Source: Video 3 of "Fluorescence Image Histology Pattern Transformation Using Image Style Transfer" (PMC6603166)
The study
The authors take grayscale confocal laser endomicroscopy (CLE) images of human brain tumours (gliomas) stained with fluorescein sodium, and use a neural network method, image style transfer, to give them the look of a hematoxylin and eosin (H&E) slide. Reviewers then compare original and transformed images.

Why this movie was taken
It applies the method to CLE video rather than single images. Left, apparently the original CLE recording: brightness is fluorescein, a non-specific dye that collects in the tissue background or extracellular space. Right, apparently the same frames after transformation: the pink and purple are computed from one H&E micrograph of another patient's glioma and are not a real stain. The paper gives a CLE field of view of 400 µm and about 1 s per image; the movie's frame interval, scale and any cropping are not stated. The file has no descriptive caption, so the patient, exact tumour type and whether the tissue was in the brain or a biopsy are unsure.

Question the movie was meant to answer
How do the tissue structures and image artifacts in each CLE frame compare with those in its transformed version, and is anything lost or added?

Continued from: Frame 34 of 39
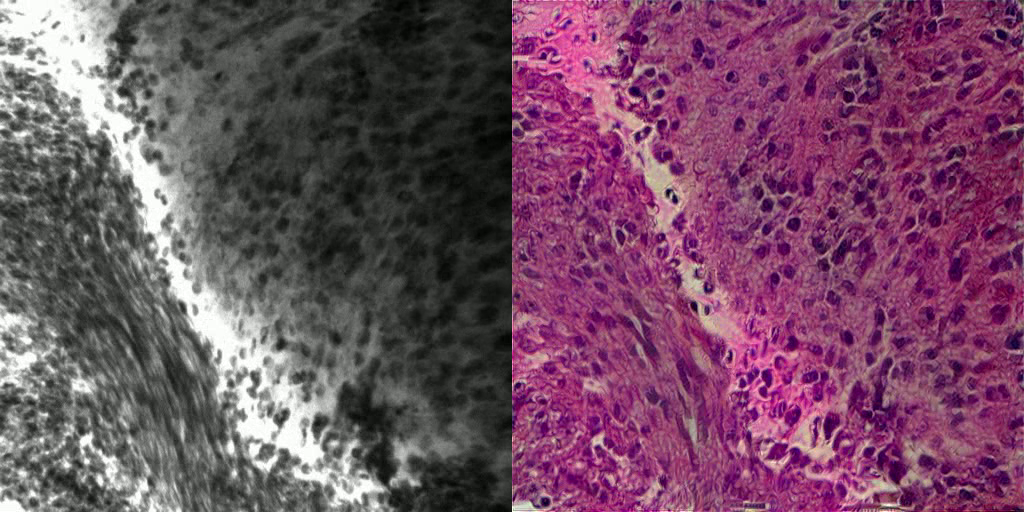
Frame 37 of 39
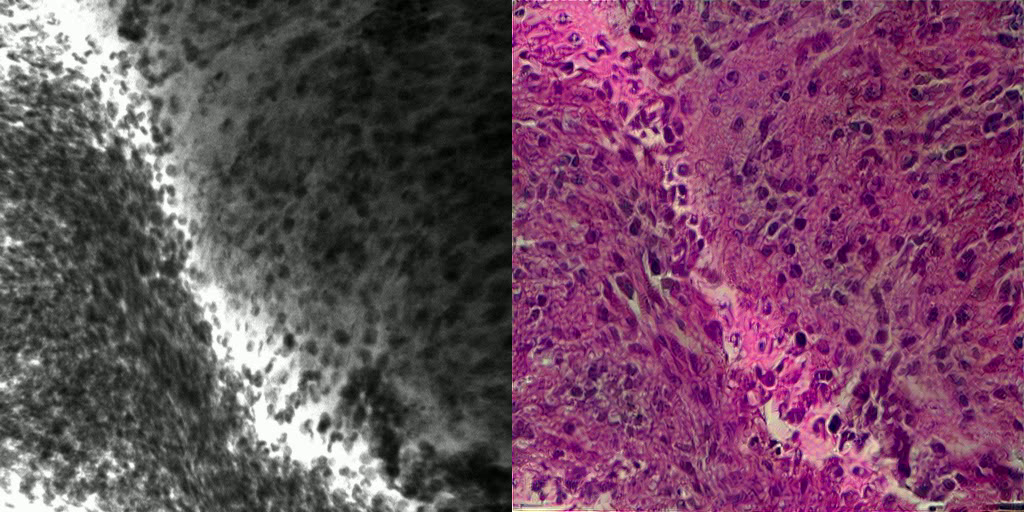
Blood beside the tumour is probably slowing and repacking. The lane's long, curved streaks shorten over successive scans into brief slanted grains. On its far side the fluorescein-rich gaps hold or widen slightly at first, then crowded, dye-excluding cells fill them. Deep tumour cells show only a small shared drift, with no zigzags or bends, so this slowing is better supported than the one I inferred before the jolt. The gaps also refilled after the earlier fast lane, which strengthens the idea of recurring rises and falls in flow, though a regular pulse remains unproven.

Some short streaks persist near the lane's inner edge, so flow has not stopped. Along the upper margin, round cells now crowd and partly bridge the narrowed plasma-like channel, perhaps spreading sideways as the current weakens. Lower down the channel widens instead, and bright fluid works around the dark clump at the margin. The clump changes outline gradually but stays close to the tissue, as expected of attached cells being undercut rather than cells in the stream.

The transformed version misses the slowing: it still draws spindle cells and pale slits in the lane. It also repaints much of the channel from empty cleft to pink matrix, although fluorescein still fills it.

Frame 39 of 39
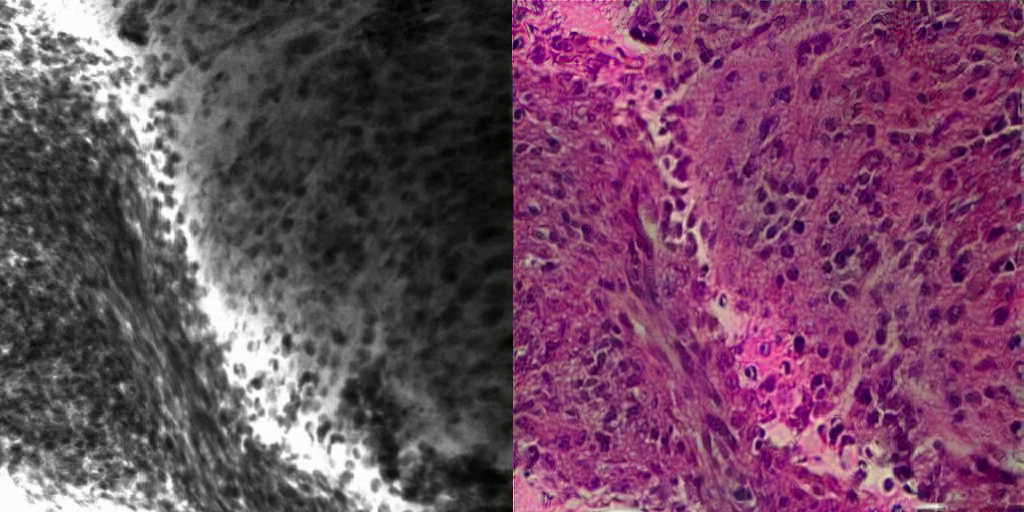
Blood in the lane beside the tumour has probably sped up a little, so the slowing I inferred looks like a passing lull. Its brief slanted grains lengthen into smooth streaks reaching farther up the margin, while cells on the far side stay grainy and crowded. Deep tumour cells hold their shape and arrangement, which again favours local flow over probe motion. Fluctuating flow gains some support, but no pulse is shown, because this rise rests on a single scan.

That is because the last frame carries over most of the previous one: below its uppermost strip, streaks, loose channel cells and even the fine grain match, apart from a slight shift. Flowing cells cannot repeat their smears exactly and a halt would leave no smear, so this is the same scan shown again. Only the uppermost strip is new. There the loose cells have regrouped and crowd further into the fluorescein pool, so blood was still moving.

The transformed version extends the spindle-like bundle with the lane, still splits the dye-filled channel into pink matrix and empty clefts, and adds branching clefts in deep tumour where fluorescein shows no matching gaps. It keeps the tumour margin but hides that the neighbouring "tissue" is probably flowing.

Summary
Fluorescein fills fluid and interstitial spaces in this probable glioma, leaving cells as dark silhouettes, so it shows where dye can go rather than nuclei. Timing is by frame, because the interval is unstated. Frames 1–4 showed an uneven, dye-pooled site as the probe apparently slid. At frame 5 the view cut to cellular tumour. By frames 10–15 a dye-rich pool with loose, regrouping cells had appeared along its margin, and by frame 17 a dense mass of cells had entered it. From frame 22 that mass behaved like streaming blood: it streaked, loosened and repacked while deep tumour cells kept their arrangement. Red cells are known to appear as dark moving objects in fluorescein-filled fluid [PMC6616132]. The margin did not hold: relative to deep tumour, fluid advanced on average about a quarter of the field's width between frames 12 and 39, the strand was gone by frame 28, and the retreat was quick across the jolt at frames 28–29. A dark clump then stayed at the lower margin. A fast lane formed beside the channel (30–31), dispersed (32), returned (34), weakened (37) and strengthened slightly (38; most of 39 repeats that scan). Whether this was a vessel, bleeding beneath the probe or fluid moved by probe pressure remains unresolved.

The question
The movie answers it partly. The transformation preserves large layout: the pool edge (1), tumour margin and cell band (25), and many individual dark cells (5, 15). It more than halves the broad range of dye brightness (5), and loses faint ring-shaped cells (25) and the readable signature of motion: zigzags soften into fibre-like texture (28), and streaked, probably flowing blood becomes a spindle-cell bundle (22, 34, 39). It adds nucleus-like bodies in nearly signal-free tissue (1), clefts without matching gaps (15, 39), and both pink matrix and empty clefts within one fluid channel (32, 39). Fine painted detail is also unstable: in deep tumour that hardly changes from frame 37 to 38 (pattern correlation about 0.85–0.9), the transformed texture matches only at about 0.4–0.5. Without real H&E of the same tissue, neither version's cell identities can be verified. Bleeding is a recognised trap even in untransformed images, because dye-rich plasma can pass for stained matrix [PMC12066426].

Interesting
First, the tumour's edge retreats while its interior stays put (12–39). If the whole 400 µm field is shown, that is roughly 100 µm. I am sure fluid replaces visible tissue, but not whether cells are washed away, pressed aside or lost as focus moves along a sloping surface. Depth stacks before and after, with contact force recorded, would separate these.

Second, the fast lane rises and falls beside the margin (30–38), perhaps from pulsation, breathing or probe pressure, with a dye-rich, cell-poor layer between it and the tumour. I am moderately sure that flow fluctuates. Time-stamped imaging with ECG and ventilation recordings could identify the driver, and a vessel-wall marker would show whether this is a lumen; excised tissue should lack a cardiac pulse.

Third, fluorescein between tumour cells fades away from the pool (15, 25, 39). Deep tumour also dimmed by more than half between frames 5 and 22, then stayed flat while the pool came closer. That gives no support to dye spreading inward during the movie; bleaching, gain correction, depth or uneven light collection could all contribute. A uniform-dye reference, fixed gain and matched histology would test this.

